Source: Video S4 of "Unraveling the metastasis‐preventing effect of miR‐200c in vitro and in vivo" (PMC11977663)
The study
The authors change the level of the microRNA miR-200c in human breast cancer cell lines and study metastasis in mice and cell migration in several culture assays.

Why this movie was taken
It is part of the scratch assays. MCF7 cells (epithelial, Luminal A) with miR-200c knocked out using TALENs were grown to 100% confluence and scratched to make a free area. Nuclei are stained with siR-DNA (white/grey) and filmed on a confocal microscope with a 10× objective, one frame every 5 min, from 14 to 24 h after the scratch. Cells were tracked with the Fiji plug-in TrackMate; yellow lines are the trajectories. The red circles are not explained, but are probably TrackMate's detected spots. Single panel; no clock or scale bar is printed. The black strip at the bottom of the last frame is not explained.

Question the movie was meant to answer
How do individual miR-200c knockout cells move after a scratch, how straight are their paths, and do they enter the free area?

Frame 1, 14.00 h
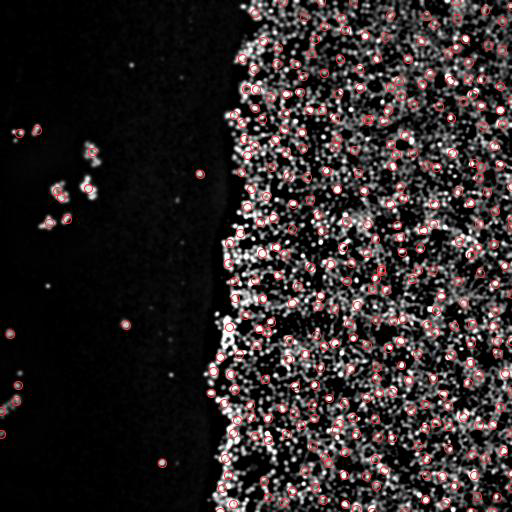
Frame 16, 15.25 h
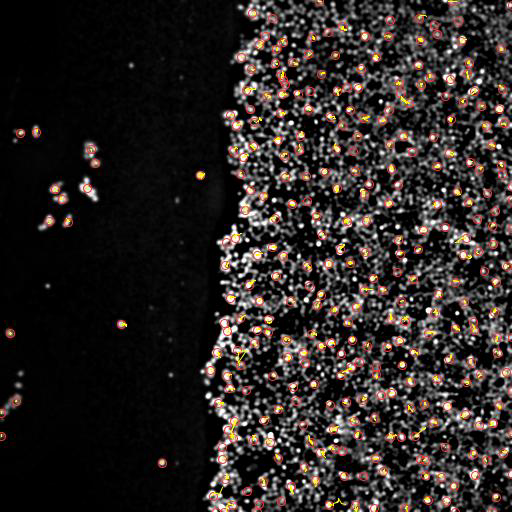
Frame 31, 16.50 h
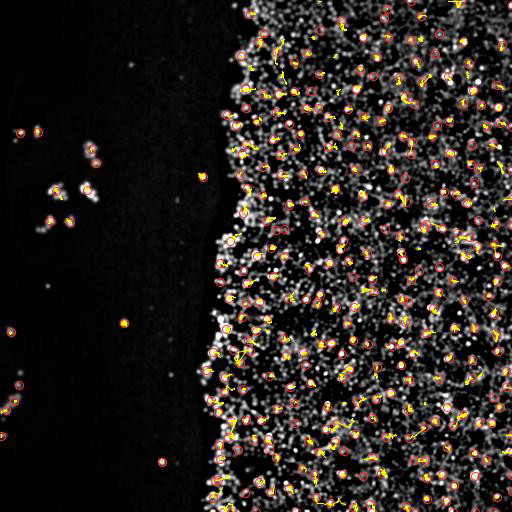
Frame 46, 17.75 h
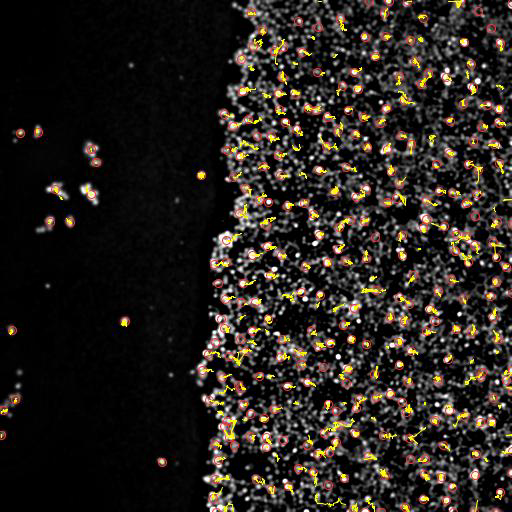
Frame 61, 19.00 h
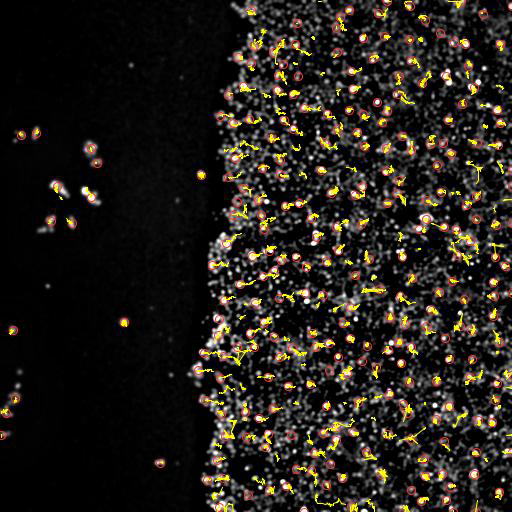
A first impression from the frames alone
Followers many rows deep move outward with the edge in miR-200c knockout cells. Seen: most nuclei as far as 10-14 rows back shift toward the free area. In most intervals they move at more than half the margin's pace, and at 16.5-17.75 h a weaker shift reaches about 20 rows. By 24 h, parallel outward trails fill the front part of the sheet, while deep trails are knotted. From the earlier notes: two wild-type fields showed much less movement at comparable depth. Inference: loss of miR-200c may make followers more motile, improve force transmission through junctions and cortex, or let a crowded sheet decompress toward the gap. Knockout might therefore change how far cells move together, rather than releasing single cells.

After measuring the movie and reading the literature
Knockout sheet moves from much deeper behind wound
In the only filmed wound of breast cancer cells lacking miR-200c (1 field), cells 20 or more rows behind the edge drift toward the gap, whereas in both filmed normal wounds (2 of 2) the drift fades within about 10-15 rows; one knockout field cannot show that the gene is the cause.

The decisive tests cannot be run on these files: there is one knockout field, no rescue and no second clone. What follows compares 1 knockout with 2 wild-type wounds.

When a crowded epithelial sheet is wounded, how many rows behind the margin are drawn along depends on crowding, cohesion and motility. The first reader saw unusually deep movement in a miR-200c knockout MCF7 sheet. That observation holds.

The raw movie of the same field lacks tracking overlay; flow analysis and nuclear tracking agree. Outward movement over 8.5 h falls smoothly from 14 px at the margin to about 9 px at 10-14 rows and 5 px at 20 rows, reaching nearly nothing at about 33 rows. Debris in the gap moves slightly the other way, so stage drift is not the cause.

Both wild-type fields move at the front but barely deeper. At 110-140 px, all 8 knockout bands move 6.2-7.8 px and none of 13 wild-type bands exceeds 0.8 px. Half-depths are less cleanly separate: one s007 band (100 px) falls within the knockout range (80-160 px). Injecting the knockout flow into real frames of either wild-type field recovers it, so the method would have seen it.

In-plane density does not explain the contrast: it survives matching in s005, and s007 is slightly less dense than the knockout. Nor does front speed alone: wild-type bands whose fronts move as fast as knockout fronts remain still behind. Fronts are nevertheless faster on average in the knockout.

Mechanism is inferred. Knockout nuclei shuffle more relative to neighbours than in s005, and earlier knockout clones move farther, with more filamin and unchanged E-cadherin. A more motile or yielding but cohesive sheet fits. Two results point elsewhere: lateral correlation of deep motion is the same in both genotypes, giving no support to better force transmission; and the authors found equal motility at high confluence, giving no support to higher follower motility. Decompression of stacked cells remains open, because MCF7 cells pile up at scratches and fading stain spoils the density test.

The authors' four-replicate closure and straightness data overlap between genotypes, while more knockout cells enter the gap. Fig. S3 shows this field's trails but no depth profile; the front-versus-bulk analysis is only for MDA-MB-231. Deep recruitment amplified by a motility signal is known from HGF-treated mammary tumour sheets. What remains new is a depth profile from one knockout field. Depth profiles of the authors' other replicates, then inducible rescue at matched three-dimensional density, would confirm or refute it.

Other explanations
1. Field or wound-history difference (about 0.45). For: one KO field; MCF7 cells stack at the scratch and roll out slowly; closure overlaps between genotypes (n=4, ns) and KO replicates scatter in S3A,C,D; s007 contains bright piles. Against: 8/8 KO and 0/13 WT bands are deep at 110-140 px, but bands share a wound.
2. Lower in-plane density in KO (0.03): countered by matching in s005 and by s007 being less dense. Out-of-plane layers are not counted.
3. Passive decompression of a piled or compressed sheet (0.35; compatible with 1 and with the best explanation). For: smooth decline with depth and slowing with time. Undecided: counted density also falls where WT does not flow (21.2 to 19.6 at 120-160 px), so bleaching confounds the test.
4. TALEN clone effect: not excluded, no rescue movie.
5. Drift, overlays, saturation or insensitive tracking (<0.03): debris, raw copy, unsaturated subset and injected-flow controls speak against it.

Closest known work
Nearest: PMC4109844 (opened): HGF/Met in DA3 mammary tumour sheets amplifies coordination and sends motility, stretching and directionality waves back from the wound. Same kind of deep recruitment; different trigger, and no travelling wave is seen here.
PMC11977663 (source, opened): MDA-MB-231 bulk cells more directed without miR-200c; different, loosely packed line, no depth profile.
PMC5931999 (opened): MCF7 TALEN KO clones travel farther as sparse cells; filamins up, E-cadherin unchanged; no wound.
PMC6867627 (opened): miR-200c induction lowers motility and filamin A; no sheet depth in passages read.
PMC5990758 (opened): MDCK speed depends on density, zero far from the front.
PMC4831833 (opened): MCF7 sheets fastest at edges, low collectivity; like WT here.
PMC5379206 (opened, abstract passage): HGF straightens MDCK paths and lowers intercellular stress.
PMC6110746 (abstract only): leader territory limited by force-correlation length.
Left as new: the measured depth profile in a miR-200c KO sheet, one field. Searches found no direct report.

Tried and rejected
First PIV script gave no output, replaced by a check. Intensity-based margins failed in fading areas (s005 y>360, late main) and in two or three s007 bands of; replaced by nuclear-density margins. My earlier statement that s007 flow vanishes by 50-110 px in all bands was too strong on a check (up to 2.2 px at 110-140 px with those margins); with corrected margins it is -1.5 to 0.5 px there. s005 y>360 is excluded from band counts; by raw x-position motion there is also limited to about 75 px. Density-fall test of decompression: confounded by bleaching. No travelling wave: the KO profile is deep from the start and slows. Main beyond 280 px gave unreliable negative values near the image border. Margin advance also differs (KO 23 vs s005 15 px by one nuclear-density margin; s007 15 vs KO 18 px by another), so "same front, deeper sheet" is not claimed. Micrometres avoided: the 50-um bar in S3 implies implausibly close nuclei (inference).

